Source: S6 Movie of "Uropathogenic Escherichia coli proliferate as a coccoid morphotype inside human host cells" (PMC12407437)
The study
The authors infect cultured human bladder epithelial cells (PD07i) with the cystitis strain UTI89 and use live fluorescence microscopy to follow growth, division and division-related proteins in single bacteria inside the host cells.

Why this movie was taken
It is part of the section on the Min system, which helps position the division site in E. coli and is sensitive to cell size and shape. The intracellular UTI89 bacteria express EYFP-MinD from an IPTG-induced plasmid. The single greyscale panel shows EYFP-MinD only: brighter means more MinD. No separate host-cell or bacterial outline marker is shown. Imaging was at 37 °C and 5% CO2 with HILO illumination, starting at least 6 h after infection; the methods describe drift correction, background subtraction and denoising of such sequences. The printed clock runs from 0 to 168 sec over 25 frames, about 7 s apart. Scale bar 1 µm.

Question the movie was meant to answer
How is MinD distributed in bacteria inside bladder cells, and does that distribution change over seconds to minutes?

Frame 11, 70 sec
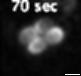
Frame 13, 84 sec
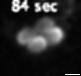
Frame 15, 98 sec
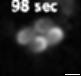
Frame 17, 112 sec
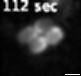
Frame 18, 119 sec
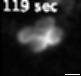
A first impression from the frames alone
MinD makes about one net turn around the elongated cell in a single direction instead of shuttling between two poles. Seen: from 63 s the MinD crescent goes from the outer end and the flank away from the round cell (63-70 s) to the inner end (77-84 s). It then wraps onto the flank facing the round cell (91-119 s), reaches the lower edge (133-140 s), returns to the outer end (147-154 s) and climbs the first flank again by 161-168 s. The outbound and return trips use opposite flanks, so the net path is a loop in one direction taking roughly 98 s (70 to 168 s). My notes described a 'flank route' and an uneven pole-to-pole return, and considered circling only for the round cell. The motion is not smooth: MinD stays at the outer end for the first minute, steps back toward the inner end between 105 and 126 s, and spreads out at 140 s. Established: Min proteins form travelling waves on flat membranes and in some wide or confined geometries, but rods normally show pole-to-pole standing oscillation. Inference: a short, wide intracellular cell may support a rotating or mixed mode, which would not leave a clear MinD minimum at one fixed midcell plane.

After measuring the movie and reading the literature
MinD slides along one side when switching ends
In one short, wide E. coli inside a bladder cell, the division-placing protein MinD waits at one end, slides along one side to the other end, waits, and comes back by a route the movie cannot settle, so a full one-way loop is likely but unproven, and the authors already describe circular movement in this cell.

The full one-way loop is not proven. MinD normally shuttles between the ends of rod-shaped E. coli. The first reader proposed that in the lower-left bacterium it runs once round the cell. I tested both halves.

The way out (63-98 s, one event) holds. The MinD crescent slides over the upper flank in 36 of 36 fits with jittered outlines and three baselines, and a synthetic mirror image reverses the answer in 35 of 36. Those frames cannot be made by mixing the two end states, the slide is visible by eye, and the neighbour's crescent is elsewhere then.

The way back (133-154 s, one event) does not hold as firmly. It rests on one step of about 131° at the faintest moment. Removing the cell's static rim pattern gives the lower flank in 24 of 24 fits; leaving it in gives 7 of 12. A synthetic return with no side at all still gives the lower flank in 9 of 12, and an earlier synthetic set gave the full turn whatever the return side. A simple exchange between the ends fits these frames almost as well. A lower-edge arc is visible, so the reader's account is likely but unproven.

Nor is the motion steady: MinD is near an end in 24 of 25 frames and changes ends only twice. The right-hand cell makes about one net turn in the opposite sense in 36 of 36 fits and takes different flanks on two trips to the same end, although one of its crossings is poorly resolved. The two upper cells reverse 9-10 times. I read the lower cells as switching ends irregularly, sliding along whichever side wins. That cause is inferred; a pausing rotation remains possible.

The paper already reports 'apparent circumferential movements' in this movie, and 'circular movements' and 'stochastic transitions' in cells under 1.3 µm, with straight-line kymographs from these two cells. It reports EYFP-MinD at about 28% of MinD in a related strain. It gives no direction or side. The nearest other paper opened shows MinD patches travelling round drug-widened E. coli and changing direction. What is left is small: in two neighbouring cells the apparent turns are opposite, one of them uncertain. Whether a loop would erase the midcell minimum is not settled: the long-axis profile dips at midcell, but the averaged lower cells look almost ring-like.

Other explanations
1) Real rotating (travelling) mode that pauses at the ends. For: net +403 to +421° with static pattern removed (12/12; 'mid' baseline +398 to +409°, 12/12), neighbour also makes one net turn. Against: only 7/12 without subtraction, at most one turn, none in the first 63 s, back-steps of about 20° at 112-126 s, pole dwells. About 17%.
2) One flank slide out, ordinary exchange between ends on return. For: polar mixing fits 140-147 s nearly completely; no-flank synthetic gives the same apparent turn in 9/12. Against: visible lower-edge arc; upper flank dark at 140 s in wider mixes. About 15%; not separable from the best explanation on the return trip.
3) Neighbour light. For: cells touch, 119-133 s is blended, residual of unmixing is high. Against for the outbound trip: the right-hand crescent is then at its far end. Under 3% for the outbound trip; may bias the return.
4) Cell rolling, drift or focus. Against: four fixed outlines in mean and SD images, cells change out of step. Under 2%.
5) Tilted axis seen in one plane: not excluded, no 3D data; compatible with the best explanation.

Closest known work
PMC12407437 (source; opened): same cell, same movie, circular movement already reported. Left as new: only phase-resolved direction and side choice.
Nearest other paper, PMC3854456 Bonny 2013 (opened): MinD-GFP patch in A22-widened E. coli moves on the membrane and changes direction; model patch follows a planar path through both poles with stochastically switching sense; cites delta-mreB cells with MinD spots circling the circumference. Differs: drug-treated, larger cells, not intracellular.
PMC1484588 Fange & Elf 2006 (opened): stochastic spherical rodA- model shows MinD gliding in rotation and oscillation direction changing. Differs: model, 1.5 µm radius.
PMC4923923 (opened): cites rotational modes in shaped cells and circular patterns in near-spherical cells; larger cells.
PMC6117030 (opened): modelled waves along the perimeter; rotation of either sense in branched cells.
PMC5217063 (opened): spiral rotation of purified proteins in chambers.
PMC12263437 (opened): mentions circular travelling waves in microdroplets.
PMC9177070 (abstract only): standing versus travelling waves in artificial cells.

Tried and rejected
My earlier use of '16 of 16 fits give +404 to +424°' as proof of a real turn: withdrawn, since synthetic no-flank returns give the same number. A synthetic with the rim mirrored in all frames was meant as a no-turn null and gave either about 0 or about -360°, again showing that a step near 180° has no safe direction. Constant-speed rotation: rejected (24/25 frames near a pole). Fixed handedness: not supported, neighbour turns the other way. Pure polar mixing for the outbound trip: rejected. Loss of the midcell minimum: not settled. Fig 3c shows a dip along the long axis and the SD image peaks at the ends, but the raw time mean varies only 123-150 grey levels round the rim and Fig 3b looks ring-like. Turning in the upper cells: not interpretable at 7 s. Could not be run: faster frames, 3D, more cycles, FtsZ in the same cell. The 'half of double crossings look like a loop' figure is arithmetic on an assumed random choice, not measured.

